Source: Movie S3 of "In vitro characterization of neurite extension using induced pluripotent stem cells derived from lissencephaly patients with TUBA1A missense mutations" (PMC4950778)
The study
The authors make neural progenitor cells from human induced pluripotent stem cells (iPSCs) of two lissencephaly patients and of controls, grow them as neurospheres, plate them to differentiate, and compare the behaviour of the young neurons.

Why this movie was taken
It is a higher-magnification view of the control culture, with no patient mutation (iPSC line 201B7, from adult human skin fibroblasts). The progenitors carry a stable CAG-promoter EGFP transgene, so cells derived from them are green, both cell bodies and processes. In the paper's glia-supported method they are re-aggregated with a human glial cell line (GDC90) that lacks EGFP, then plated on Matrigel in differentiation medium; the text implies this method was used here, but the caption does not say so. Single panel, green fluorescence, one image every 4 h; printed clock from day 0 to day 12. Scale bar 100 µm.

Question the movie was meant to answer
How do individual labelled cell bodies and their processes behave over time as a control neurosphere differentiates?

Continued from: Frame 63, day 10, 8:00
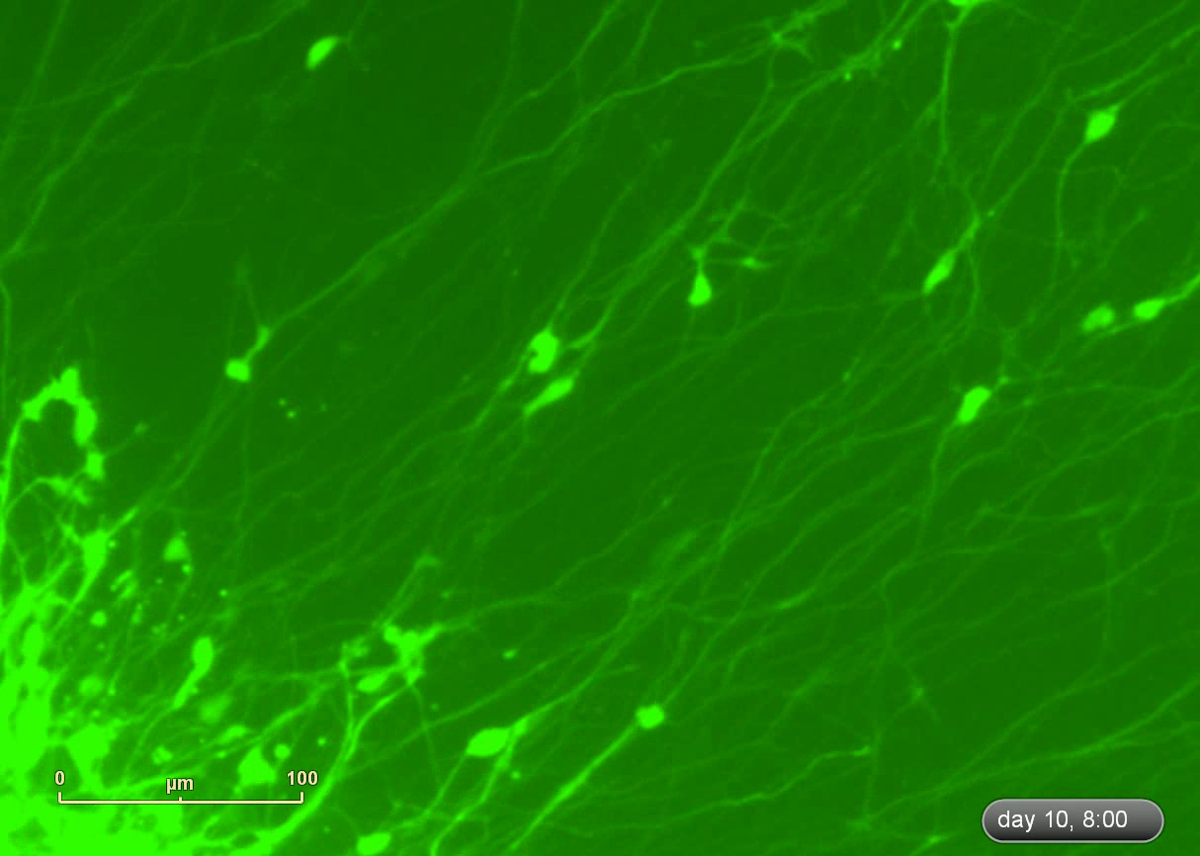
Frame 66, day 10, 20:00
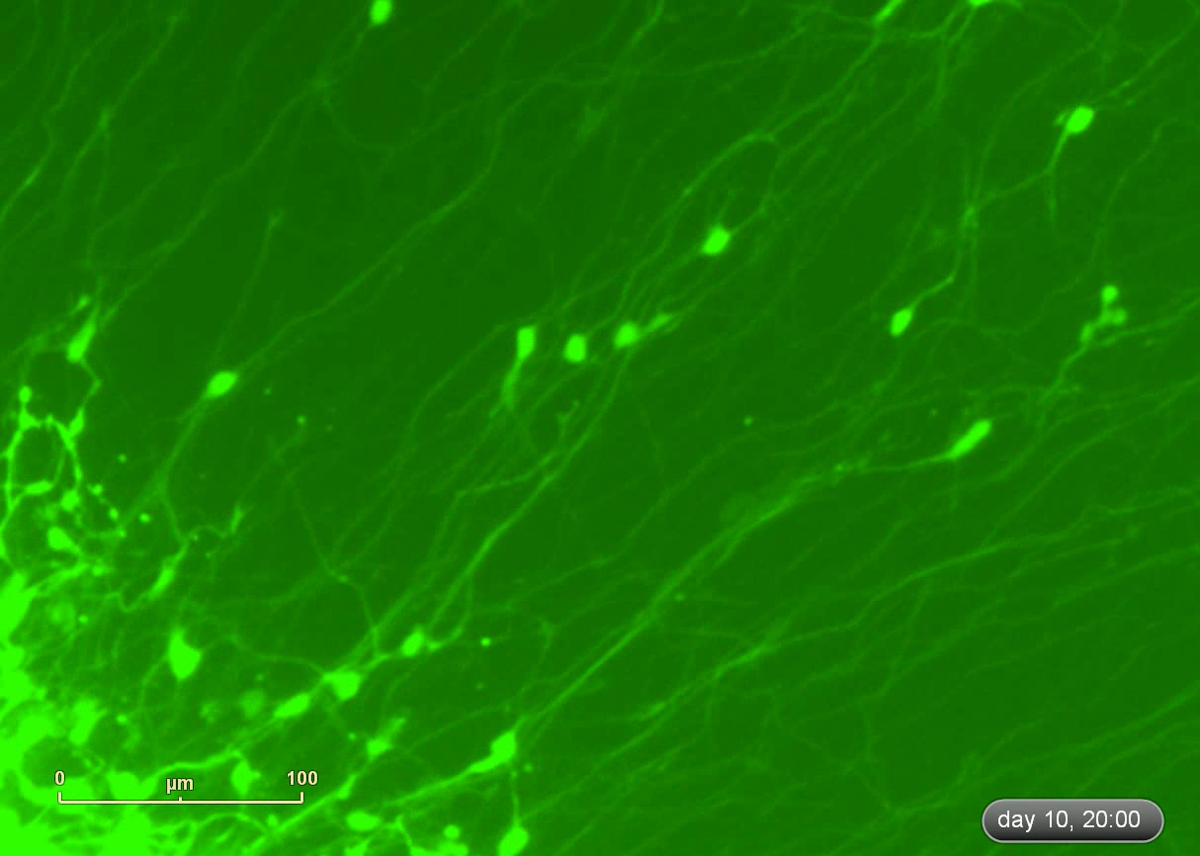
Migrating neurons are forming chains while their speeds and directions stay independent. In mid-field, the clustered trio has opened into a file about 20 µm apart: two advanced while one stayed. The neuron ahead dropped its forked process, gained about 22 µm by 12:00 as a spindle, then nearly stopped. This fits choosing one route before nuclear advance. Near the sphere, a branched cell gave way to elongated bodies, then three somata along a shared path. An outer neuron backed up about 25 µm by 16:00, still trailing a curved outward process, while a neighbour moved less than 10 µm.

The flank loop has opened into thinner, branched processes, and a soma moved about 35 µm outward from it, so the loop held a living, remodelling cell. Beads remain there, so some loss is likely. Nearby, a straight neurite appeared by 16:00 and was gone by 20:00, probably retracted. Far out, one of a pair had gone by 12:00, and the other now appears as small lobes joined by narrow bridges at a fork in its processes: probably a soma being squeezed or reshaped, though fragmentation is possible.

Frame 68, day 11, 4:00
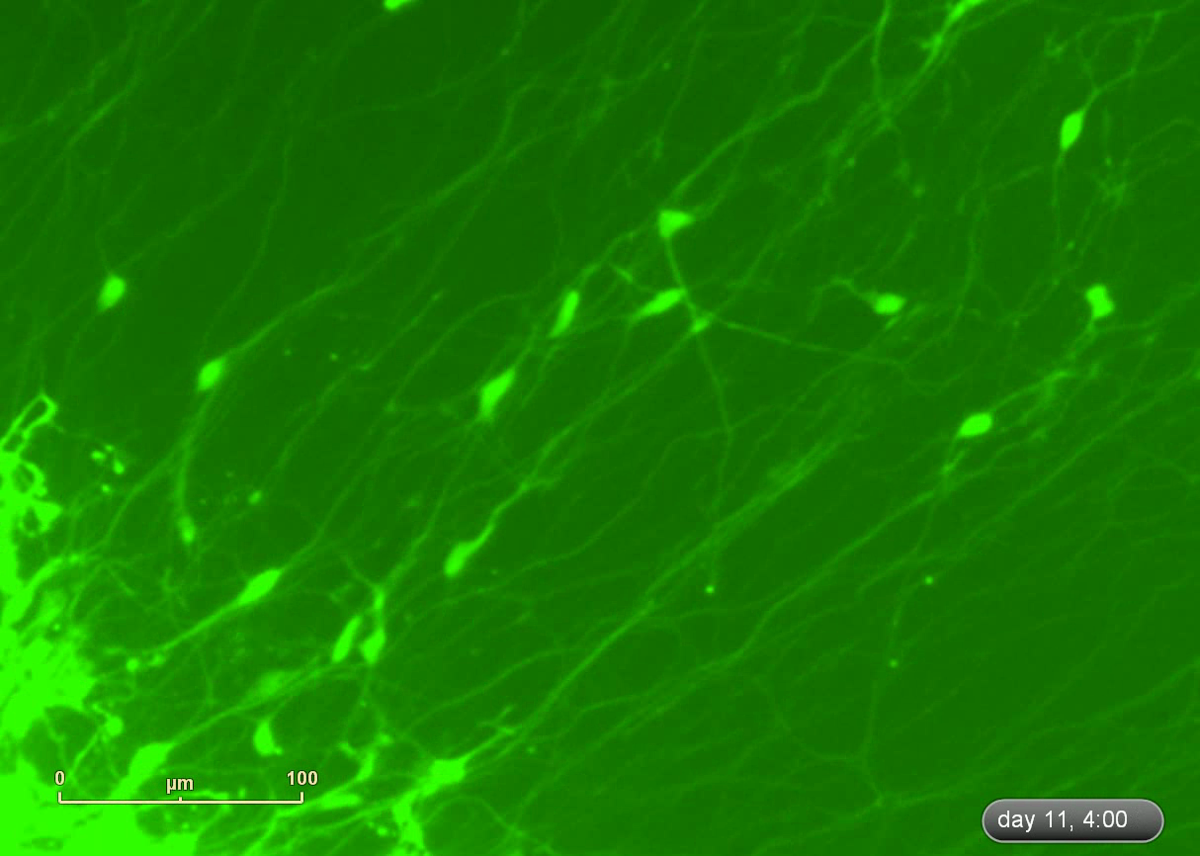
Near the sphere, neurons are polarising and then translocating. The broad multipolar cell there seems to become an elongated body by day 11, 0:00, then a spindle about 20–25 µm farther out with a long trailing process. One of three grouped somata probably ran 35–40 µm along a thick outward process by 4:00, while two stayed. One process apparently gains microtubule support before the nucleus follows.

In mid-field, the trio's lead cell advanced about 30 µm and nearly met the neuron ahead, then slipped back about 13 µm. Its two followers separated, one outward and one sphereward, though which is which is unclear. The neuron ahead became triangular, with a process now crossing the stream: it is probably testing routes again.

On the flank, the escaping soma gained another 20 µm while processes behind it contorted and beaded, so departure and breakdown coexist. Its inner neighbour's rear process now ends at a rounded bulb, either a retracting end or a small soma following along it. Far out, the lobed body has become a single compact soma again, so it was reshaping and not dying.

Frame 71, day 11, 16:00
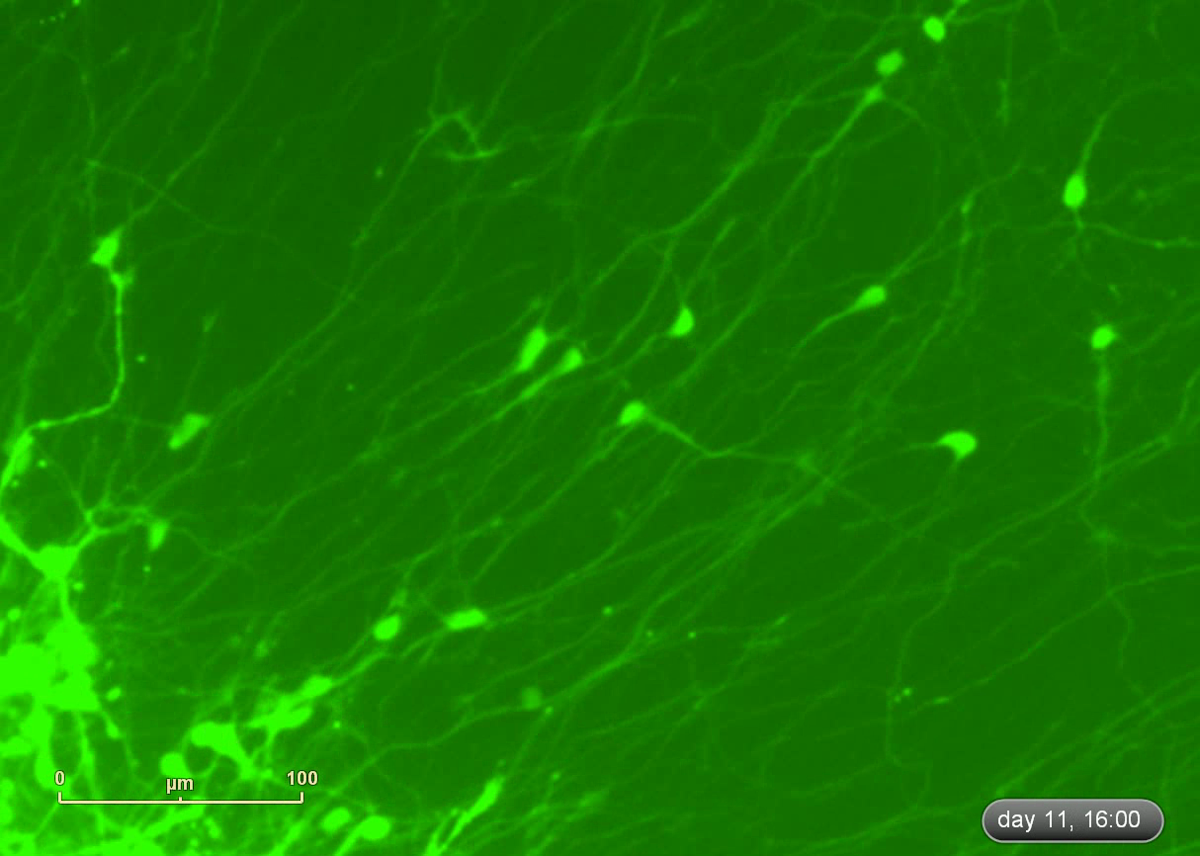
Mid-field neurons are again changing course individually. Between 4:00 and 8:00, if followed correctly, the triangular neuron that was testing routes moved about 33 µm into its cross-stream process, which still runs ahead of the soma. One of the competing processes has apparently gained traction and microtubule support, and the nucleus followed it across the stream instead of along it. Its neighbour slid nearly 40 µm sphereward, while a soma beside them moved little. By 16:00 most somata, neurites and the sphere's flank sit 10–20 µm farther back together. This is mainly a field shift of about 12 µm and not a shared retreat of the cells. The isolated flank neuron kept its place in the frame, so relative to its surroundings it probably gained about 10–15 µm.

That flank neuron is now joined to the sphere's edge by a thick, sharply kinked process about 90 µm long. A winding process had approached it by 12:00, then straightened, suggesting attachment and tension. The looped, beaded flank has opened into a broad body with several thick processes, so it is reorganising as well as losing processes. The bulb behind the inner flank neuron had become a separate rounded body by 8:00, so it was probably an arriving soma.

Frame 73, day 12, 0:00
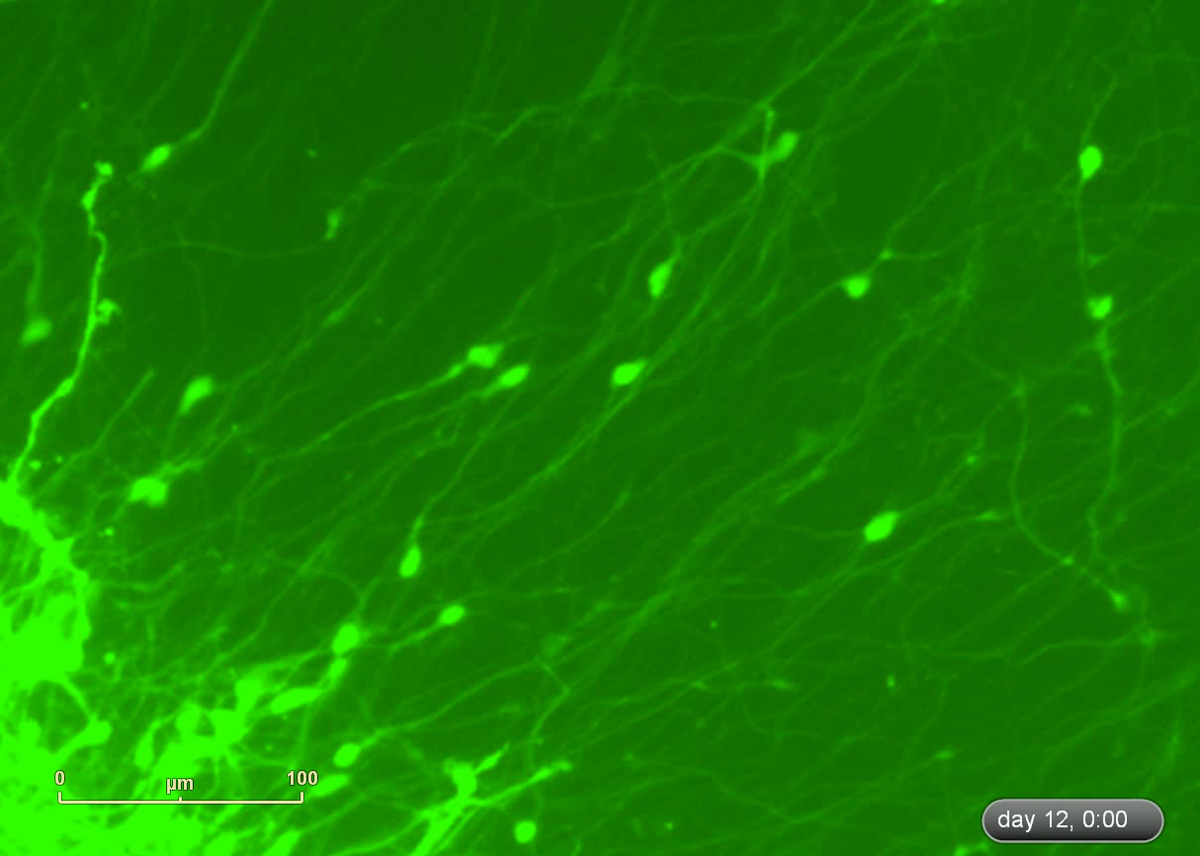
Neurons end the movie still migrating in both directions, so contact and direction remain reversible. The flank neuron, nearly still until 20:00, then advanced about 25–30 µm relative to its surroundings behind a long outward process. The thick, kinked process from the sphere straightened but now ends roughly 20 µm short of the soma, so their joining was a temporary contact, or this is a trailing process that has parted.

Two outer neurons, if followed correctly, ran about 55–65 µm sphereward relative to the neurites, against a 17 µm outward field shift in the last 4 h. One was crescent-shaped, showed a sphere-side process by 20:00, then moved its soma nearly 50 µm that way by 0:00. The other drew close to a fork in its process. This fits one process gaining traction before microtubules and actomyosin move the nucleus. Two far neurons shifted only as much as the field and probably rested.

Another soma, first seen beside the sphere's flank at 20:00, gained about 10 µm outward. These control neurons thus show early neurite outgrowth, later intermittent soma migration and continual process remodelling, the baseline for mutant cultures.

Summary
A differentiating neurosphere sends out neurites first, and cell bodies follow along them. Adhesive growth cones probably pull while microtubules consolidate the shafts; microtubule motors and actomyosin then probably move the nucleus. No labelled cell was in the field at day 0. Processes entered by day 1, 8:00, and tips then advanced about 17–25 µm/h. The early fan loosened into a network by day 3, and later neurites restored radial alignment by day 4, 12:00, when the first convincing soma appeared near the sphere. Two somata lay well ahead at day 6, 0:00, about ten were free by day 6, 20:00, and about 20 by day 8, 8:00. From then on the number changed little, while individual neurons ran, paused, regrouped and sometimes reversed. Processes branched, retracted or beaded throughout. Several jumps shared by all structures were field shifts of up to about 19 µm. At day 12, 0:00 many somata were dispersed among dense, still roughly radial neurites, and the system had not settled.

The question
Partly answered. Labelled processes arrive about three days before the first convincing soma (day 1, 8:00 versus day 4, 12:00). Cell bodies then move individually and intermittently along neurites, mainly outward, with runs of 30 µm or more per 4 h between pauses (days 6–8). Later some move sphereward (day 9, 12:00; day 12, 0:00) or across the stream (day 11, 8:00). They change between spindle, teardrop and multipolar shapes, and their processes stay provisional. The 4 h interval leaves many identities uncertain and hides short nuclear jumps. One field, without neuronal, nuclear or glial markers, cannot prove cell type, show glial support or establish a mutant difference.

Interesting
Somata often reverse, sometimes after a sphereward process appears (day 11, 16:00 to day 12, 0:00). Migrating interneurons elsewhere also reverse often and briefly (PMC11412908). Competing processes may set direction by traction and microtubule support. Confidence is moderate for reversal, low for mechanism. Sparse nuclear and microtubule labels, imaged every 5 minutes, with local microtubule or myosin inhibition, would test this.

Process extension and soma advance are separable: the long spindle stalled on days 8–9, and a tip probably gained 100 µm by day 10, 4:00 while a nearby soma moved about 15 µm. Nuclear coupling may be a separate control point, as in other migrating neurons (PMC7080992). Confidence is moderate; tracking tip and nucleus in the same cell, with dynein or LIS1 knockdown, would test it.

This radial, neurite-first pattern resembles the study's wide-field control with glia, whereas the control without glia spread as a dense sheet of cells within two days. Glia may favour neurite-guided migration over sheet spreading. Confidence is low, since single cultures are compared; labelling, removing or replacing the glia with their conditioned medium would test it.

